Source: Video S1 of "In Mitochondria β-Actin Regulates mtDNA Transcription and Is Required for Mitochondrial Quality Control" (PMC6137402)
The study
The authors compare wild-type (β-actin +/+) and knockout (β-actin −/−) mouse embryonic fibroblasts, to test whether β-actin has a role in mitochondrial function, including under mitochondrial stress.

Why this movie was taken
It follows living cells of both genotypes under stress. CCCP, a mitochondrial uncoupler, was added to the culture medium at 30 µM, and time-lapse imaging began immediately afterwards, with the same interval for both genotypes. Two panels side by side: WT on the left, KO on the right. The images are greyscale and look like transmitted light; no fluorescent marker is mentioned. The panels differ in background brightness from the start. A clock is printed at top left, starting at 00:00; its units and the frame interval are not stated. Scale bar 15 µm in each panel. In the last available frame only the upper part of the left panel is visible and the rest is black; this looks like a layout or file artefact.

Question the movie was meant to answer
Does the morphology of wild-type and β-actin knockout cells change after CCCP addition, and if so how and when in each?

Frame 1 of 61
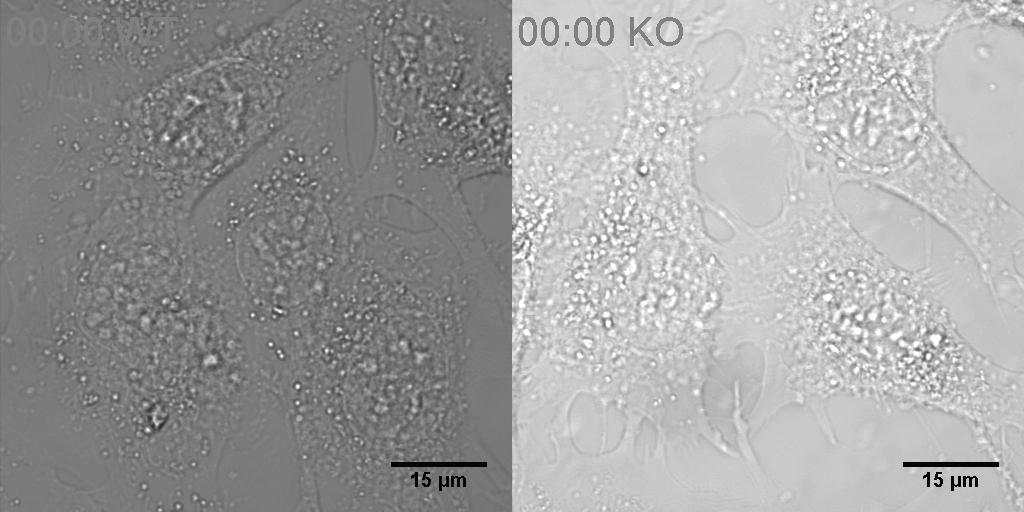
These are mouse embryonic fibroblasts, flat adherent cells whose shape depends on the balance between actomyosin tension in the cortex and stress fibres and attachment to the substrate and neighbours. Their mitochondria pump protons across the inner membrane and use that gradient to make ATP, which actin turnover, myosin and ion pumps all consume. CCCP carries protons back across the membrane, collapsing the gradient; ATP synthase can then run in reverse and burn ATP, although glycolysis can partly compensate. In other cells, depolarised mitochondria fragment and actin assembles around them. Knockout cells lack β-actin but, from other work, still have other actin isoforms, so the test is whether those suffice under this stress.

At time zero both genotypes are still spread and attached, with no obvious rounding or blebbing. Wild-type cells form a nearly continuous sheet, with oval nuclei outlined and refractile granules crowded around them. Knockout cells are also granular around the nucleus, but thin processes and concave edges border wider cell-free gaps, perhaps reflecting altered tension or simply local density. The granules are probably a mixture of lysosomes, lipid droplets and other vesicles; without a label, mitochondria cannot be identified with confidence. This is effectively the baseline, since CCCP has only just been added.

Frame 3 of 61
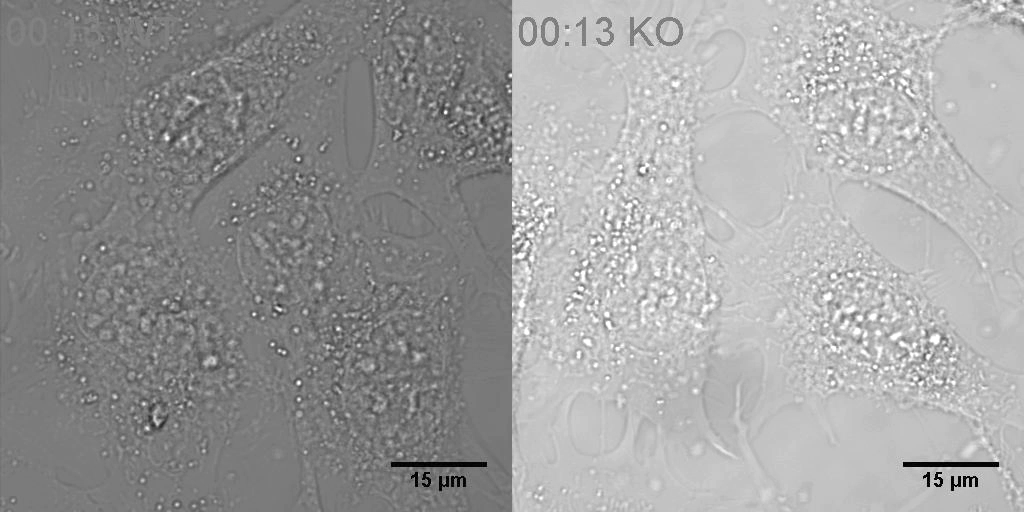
Both genotypes stay spread and attached through the first 13 clock units after CCCP, but the lower right-hand wild-type cell is already drawing in slightly. Its edge along the open gap moves back by just under 1 µm, and the near rim of the oval opening on its other side recedes by about the same amount. Fine fibres cross both spaces from the first frame, as retraction fibres would, so this withdrawal may have begun before imaging and cannot yet be credited to the uncoupler. Knockout cells keep the concave edges around their gaps, with no rounding or blebbing in either genotype. If the proton gradient has already collapsed, the loss has not yet cost these cells their general adhesion or cortical support; glycolytic ATP and pre-existing actin structures probably suffice for now.

Inside the cells, granules shift among their neighbours around the nuclei in both genotypes, typically by only a few tenths of a micrometre between frames, while the nuclei stay put. In the left-hand knockout cell the cluster beside the nucleus rearranges, and part of the cell margin looks crisper, though a small focus change could explain that. The granule movement fits continuing motor-driven transport, but passive jostling would look similar at this interval.

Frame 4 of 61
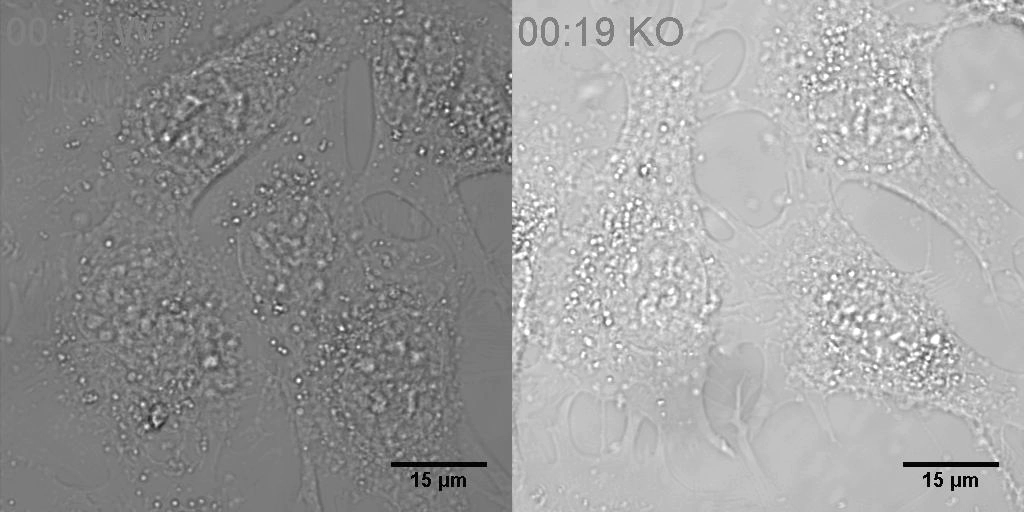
Both genotypes still hold their overall spread shape at 00:19, so any loss of mitochondrial ATP has not yet led to gross collapse of the cortex or loss of adhesion. The lower right-hand wild-type cell keeps withdrawing slowly: its edge along the open gap and the rim of the oval opening have each receded about 1.4 µm since the start, so the lamella between them is narrowing from both sides. The other wild-type cells show only local shuffling of granules.

Knockout cells may be starting to change at their thin margins. Fine spikes along the gap beside the lower right-hand cell, and the strands crossing the gap to its left, stand out more clearly, while the main cell edge has barely moved. These could be retraction fibres, membrane tethers left attached as thin lamella pulls back, perhaps because the remaining actin isoforms support that edge less well. But similar spikes were already there at 00:13, and a slight focus shift would sharpen them too, so this is not a genotype-specific response. Granules in the same cell rearrange beside a nuclear region that stays put, so the cell interior remains mobile without visible contraction of the cell body.

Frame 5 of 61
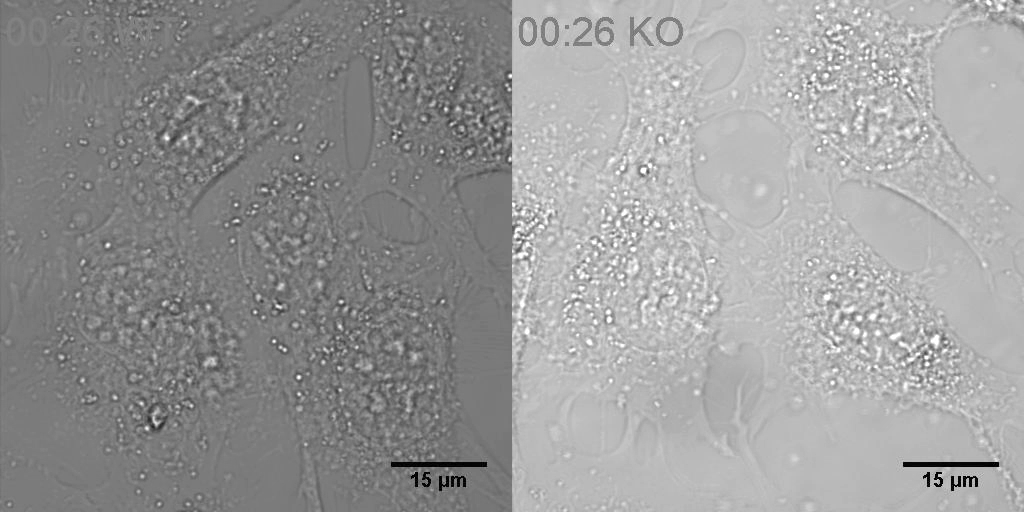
The lower right-hand wild-type cell is now clearly, if slowly, losing lamella, while both genotypes otherwise remain spread and attached at 00:26. Its edge along the open gap has receded about 2 µm since the start and the rim of the oval opening by a similar distance, both one way and step after step, which focus drift would not produce. Adhesions at these two margins are probably yielding to actomyosin tension, whether or not CCCP is the reason. Its wild-type neighbours make only small local moves.

The knockout cells' thin margins seem to be remodelling locally rather than pulling back. The large round gap between the cells keeps nearly the same size, while the small oval gap beside it loses its crisp rim and looks partly filled. A thin lamella may be creeping across it, and pale folds along the neighbouring margin could be ruffles. If so, the remaining actin isoforms can still drive protrusion with the ATP available. A small focus shift could also fade such faint edges.

The spikes and strands I suggested might be retraction fibres are now fainter instead of longer, which weakens the case for early retraction in the knockout cells.

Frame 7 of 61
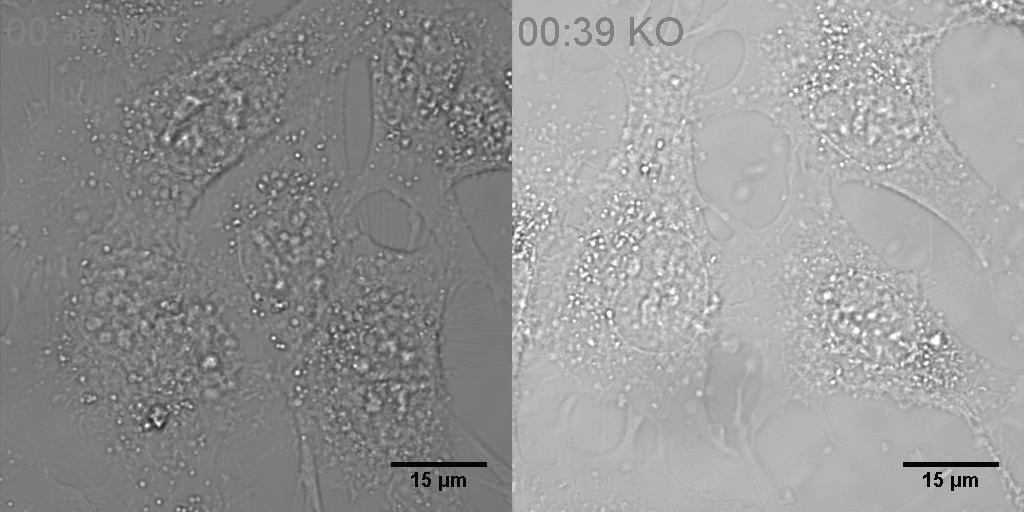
The lower right-hand wild-type cell keeps retracting, and faster: by 00:39 its edge along the open gap has withdrawn about 4.5 µm since the start, and the oval opening has deepened by about 3 µm on the other side. The lamella joining this cell to its neighbour is therefore being thinned from both sides, and the rounder, darker rims fit edges thickening under tension as adhesions let go, more than a focus change. Fibres left across the cleared ground are probably membrane still anchored at old adhesions. No cell of either genotype rounds up or blebs, so cortex and most adhesions still outlast any loss of mitochondrial ATP.

In the knockout cells, the small oval gap beside the large round one has a clear rim again at 00:32 and keeps it at 00:39. This argues against my suggestion that a lamella was filling it; a brief ruffle or a focus change at 00:26 is more likely. The round gap and the long gap next to it hold their outlines, so these margins are neither advancing nor retracting much.

Granules still rearrange around stationary nuclei in both genotypes. So far the clearer retraction is in wild type, in one cell.

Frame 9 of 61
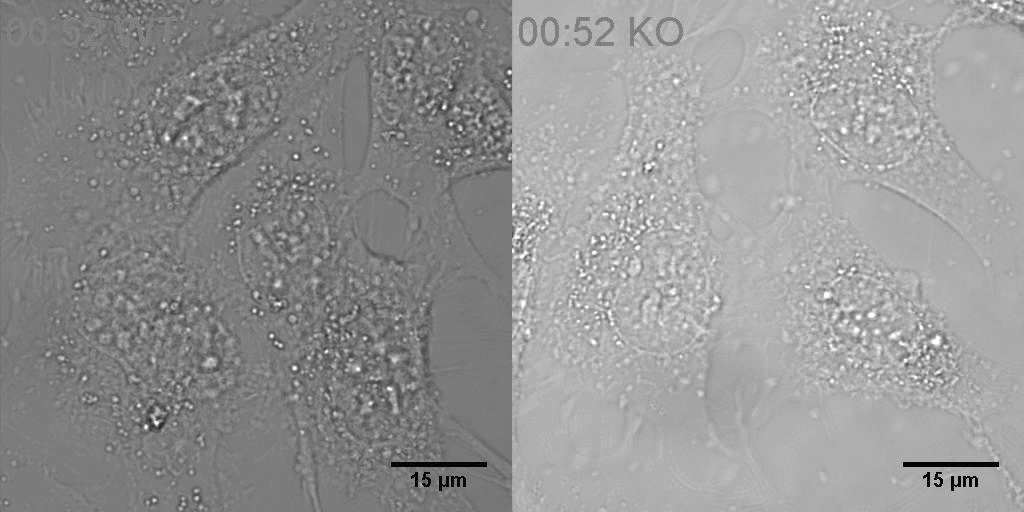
The lamellar bridge of the lower right-hand wild-type cell is close to failing. By 00:52 its edge along the open gap has withdrawn about 6 µm since the start and the rim of the oval opening about 5 µm, so only a narrow, fibrous strip still links it to its neighbour. Both edges are darker and thicker, as expected when a lamella is pulled in under tension faster than its adhesions can be renewed.

Knockout cells stay spread and attached, though a margin moves locally. The lower right-hand knockout cell pushes a small, smooth lobe into the long gap: the faint fold at this edge at 00:39 is a distinct projection by 00:45 and rounder at 00:52. This could be a short lamella or ruffle, meaning the remaining actin isoforms can still drive protrusion, or a small bleb where membrane has come loose from a weakened cortex. One isolated lobe cannot separate these. The thick concave edge across the gap keeps its curve, as expected if it is still under tension. At this point retraction is further advanced in wild type than in knockout, but in a single cell.

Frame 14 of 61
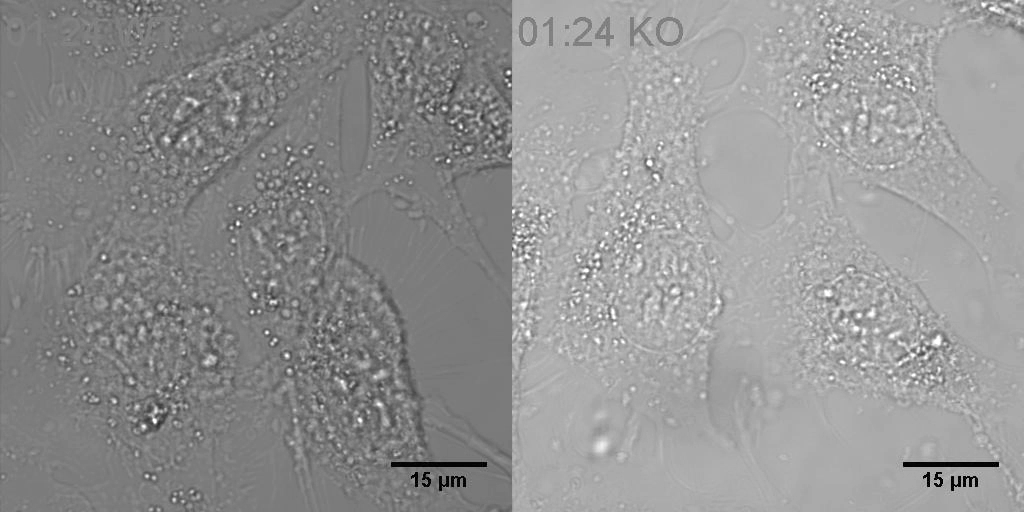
The lower right-hand wild-type cell has lost its lamellar connection to its neighbour, completing the retraction under way since the start. At 00:52 a narrow bridge still separated the oval opening from the open gap; by 00:58 only fibres remain, and by 01:05 the two spaces have merged. The freed margin has withdrawn about 8 µm in all by 01:05 and little further by 01:24, becoming a thick, convex edge. Fine fibres fan out from it across the vacated area, probably retraction fibres still anchored at old adhesions. Steady withdrawal that slows once the bridge is gone fits adhesions yielding to actomyosin tension which then falls. CCCP may have weakened adhesion or raised tension, but ordinary fibroblast retraction is possible, all the more because it was already in progress in the first frames.

Most knockout cells remain spread around their gaps, but the thin lower lamella of the left-hand cell begins to draw up, its sheet reduced to strands between the small windows. The lower right-hand cell's lobe flattens, leaving fine spikes and perhaps slight withdrawal, consistent with a transient ruffle or bleb. Retraction is thus clearer in wild type so far, but in only one cell.

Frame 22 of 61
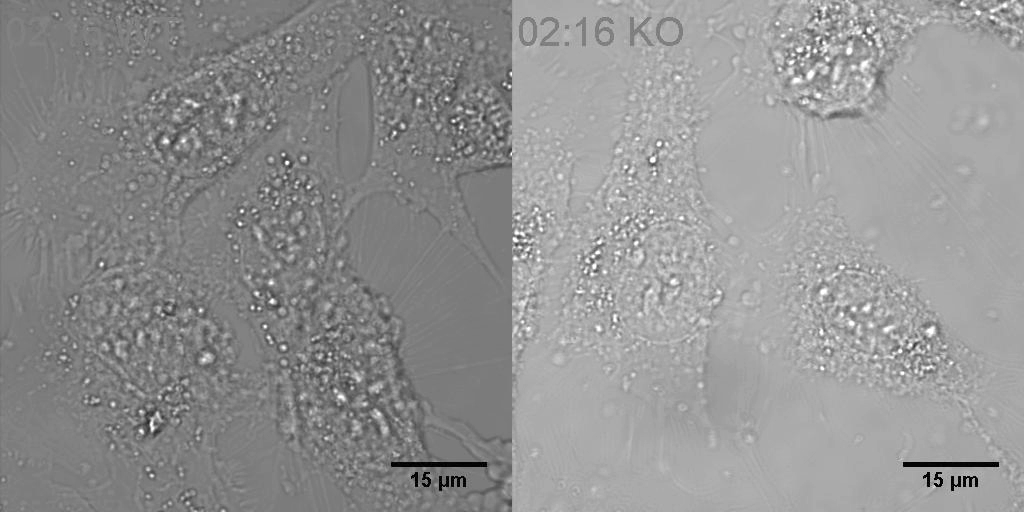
The upper right-hand knockout cell loses its spread attachments and contracts into a compact body, the largest shape change so far. It still spans the gaps at 01:50. By 01:57 its lower right arm has let go, leaving a pointed corner, and by 02:10 the rest of the lower margin has followed; 02:16 adds little. Retraction fibres fan from its thickened edge to old adhesion sites, and its nuclear outline disappears as the cell thickens. Such fast release fits recoil of pre-stressed actin, probably with myosin contraction on remaining ATP. In other work, β-actin knockout fibroblasts show increased Rho-ROCK signalling (PMC3883714), which could contribute. The left-hand knockout cell also retracts, far more slowly: its lower lamella shortens by a few micrometres and leaves fibres behind, while its body stays flat.

In wild type, the already retracted lower right-hand cell changes from a smooth to a lumpy margin, with a rounded bulge standing out from about 02:03. Round bulges also line the arm at the corner of the field by 02:10. These are probably blebs, where pressure pushes membrane off a weakened cortex, so blebbing is seen first in wild type. A slit with fibres opens between this cell and its left-hand neighbour. Retraction is no longer clearer in wild type, as I wrote at 01:24.

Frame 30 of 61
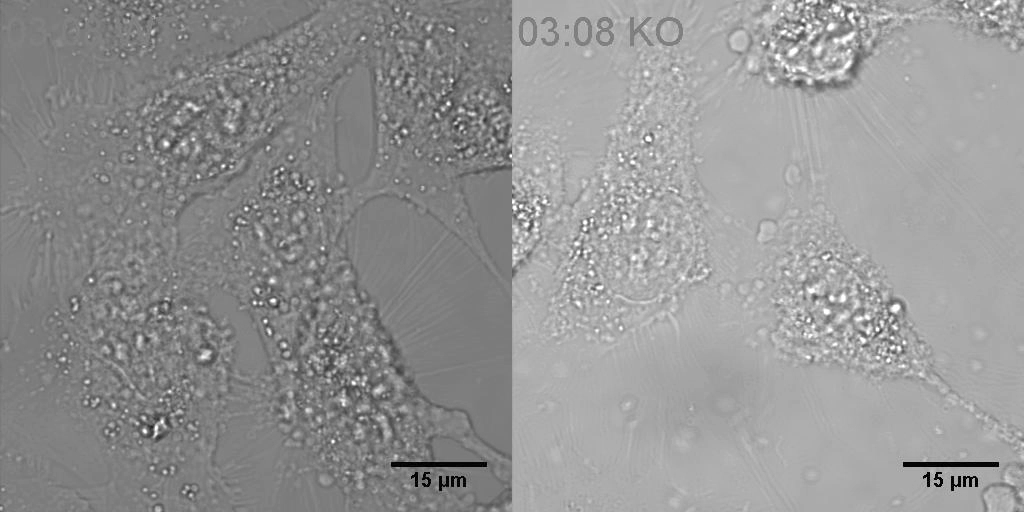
Retraction now spreads through the knockout cells, so the contraction of the upper right-hand cell is no longer an isolated event. The lower right-hand cell draws inward gradually from about 02:23, leaving a thin, beaded tail toward its old attachment and partly hiding its nuclear outline as it thickens. The left-hand cell, whose lower lamella had been shortening slowly, loses the last of it abruptly between 02:42 and 02:55, leaving fibres below a nucleus that is still clearly outlined. Failing adhesions under residual actomyosin tension could explain both.

Knockout cells also start to bleb. The compact upper right-hand cell pushes out a large, smooth lobe by 02:36, gone by 02:49, then a round bleb on its left by 03:02. A cell at the lower right corner of the field shows clear rounded blebs from 03:02. A lobe that retracts suggests cortex rebuilt beneath it, implying that remaining actin isoforms and ATP still support contraction. Spheres appear beside the lower right-hand cell, either shed blebs or debris.

In wild type, a smooth bleb grows to roughly 5 µm where the arm joins the lower right-hand cell, so blebbing occurs in both genotypes. The slit between this cell and its left-hand neighbour widens over fibres, but the other bodies stay broad. Knockout retraction is now more widespread in this field, though few cells are visible.

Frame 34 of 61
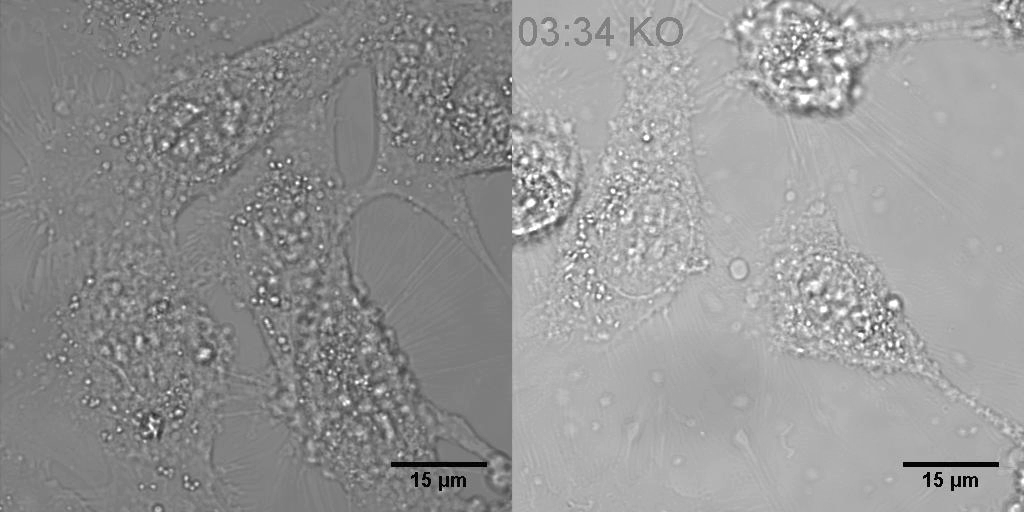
Knockout cells keep rounding up, and another one joins them. A cell at the left edge of the knockout field, a patch of granules for most of the movie, shows just the rim of a dark, curved border at 03:08; more of this border comes into view from about 03:21, and by 03:34 it is a compact body. Loss of adhesion under residual contractile tension fits, though much of this cell lies outside the field. The upper right-hand cell becomes rounder and lumpier and shifts downward over its own retraction fibres, still tethered to a neighbour by a thick strand, so it is weakly anchored rather than free; a round bleb on its left persists to about 03:28.

The lower right-hand knockout cell carries a round vesicle at its tip from 03:15 to 03:28, probably a bleb, gone by 03:34. A similar sphere in the gap beside it could be a shed bleb or floating debris. The left-hand cell stays flat with a clear nuclear outline, so timing varies between cells.

Wild-type cells stay broad; the bleb on the lower right-hand cell's arm shrinks, its margin becomes somewhat lumpier and its arm thinner, but none rounds up. The genotype contrast strengthens, still with few cells.

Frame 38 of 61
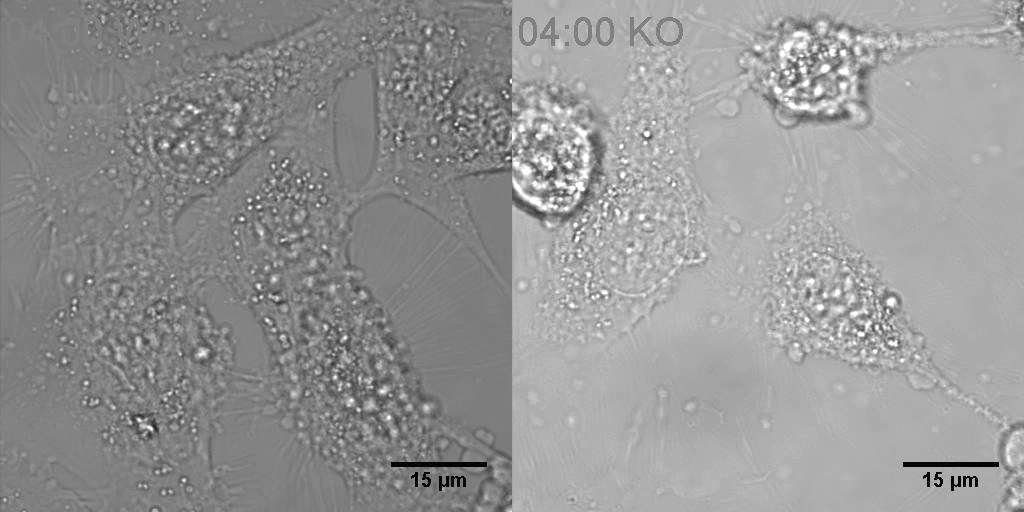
Blebbing now becomes the main change in the knockout cells, over and above retraction. The upper right-hand cell shrinks to a smaller, more angular body; rounded bulges crowd its margin from 03:47, and by 04:00 several clear blebs hang from its lower edge and strand. Cytoplasmic pressure is probably lifting membrane off a weakened cortex while residual myosin contracts. This could be ATP stress or early apoptosis, which the images cannot separate. The compact cell at the left edge is lumpy, then gains a thicker, smoother border as it rounds and shifts further into view. The lower right-hand cell keeps its shape but sprouts small blebs on its margin and tail, whereas the left-hand cell stays flat with its nuclear outline intact.

The free sphere between the knockout cells shifts and fades, as a shed bleb or debris would.

In wild type, the lower right-hand cell's body bulges and blebs gather along its arm, so blebbing is not knockout-specific; its neighbours remain broad.

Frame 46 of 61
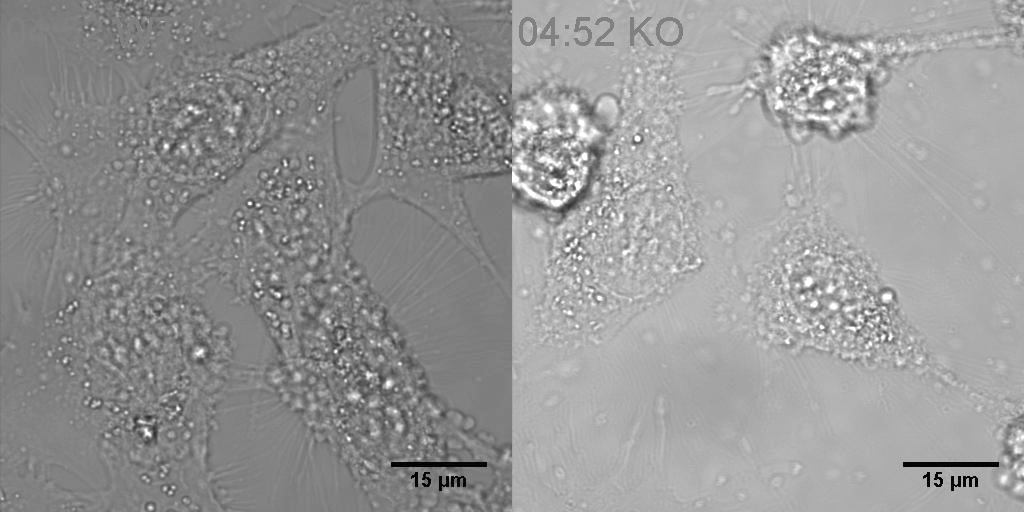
The compact knockout cells now bleb in cycles, so their cortex is failing locally and then recovering. The upper right-hand cell inflates a cluster of large blebs on its upper left side by 04:20; the site moves along its top by 04:33 and the blebs are gone by 04:46, when smaller ones crowd its lower edge. At the lower right corner, a cell mostly out of view pushes in clear blebs several micrometres wide until about 04:26, which then give way to smaller ones. Such turnover implies that remaining actin isoforms rebuild cortex under detached membrane and myosin pulls it back, so some ATP is still available, probably from glycolysis. This argues against simple energy collapse, though apoptotic cells also bleb this way. The compact cell at the left edge grows a clear bleb by 04:46. The lower right-hand cell shows transient blebs on its upper margin while its tail thins; the left-hand cell remains flat.

In wild type, the lower right-hand cell's left margin grows lumpier, with a broad granular bulge, and its lower left edge creeps inward by about 3 µm over fibres left on the substrate. The upper left-hand cell's thin margin may be receding. None rounds up, so the response differs more in extent than in kind.

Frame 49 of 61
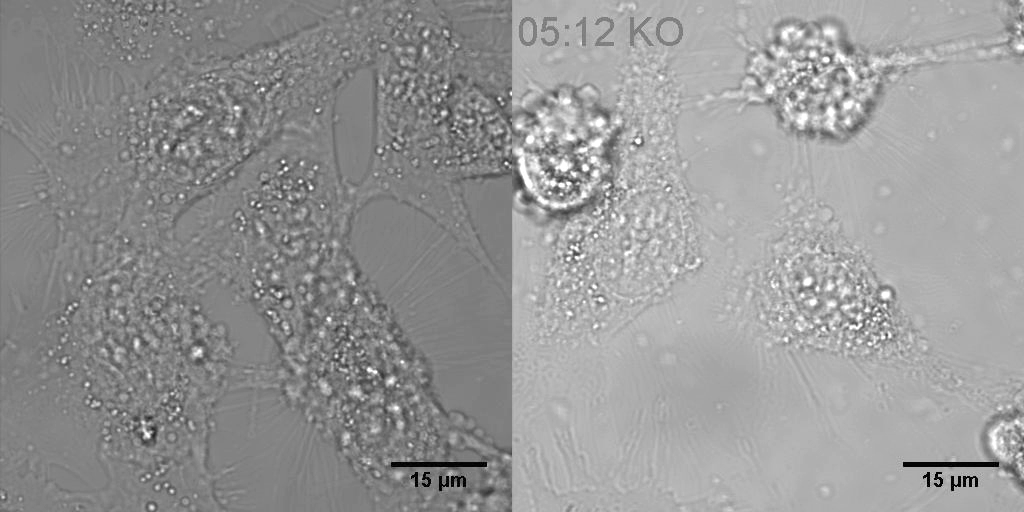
The compact knockout cells keep blebbing vigorously, with old blebs retracting as new ones form. The upper right-hand cell pushes out a large bleb beside its left tether at 04:59, then a cluster by 05:05, and by 05:12 smaller blebs cover much of its upper margin as its angular body rounds. In the compact cell at the left edge, the bleb seen at 04:52 flattens and is gone by 05:05, while others bud along its top. Bleb sites therefore move around the cortex, as expected if pressure finds new weak spots while actomyosin repairs old ones, so both cells probably still have some ATP.

The blebbing knockout cell at the lower right corner moves further into view as a compact, thick-edged body. The tail linking it to the lower right-hand cell fades, which could mean lost tension or detachment, though focus has also moved toward the substrate fibres. The left-hand cell remains flat.

Wild-type cells change little: they stay broad, and the lower right-hand cell stays elongated and lumpy without rounding, its lower left edge still creeping inward by a micrometre or so.

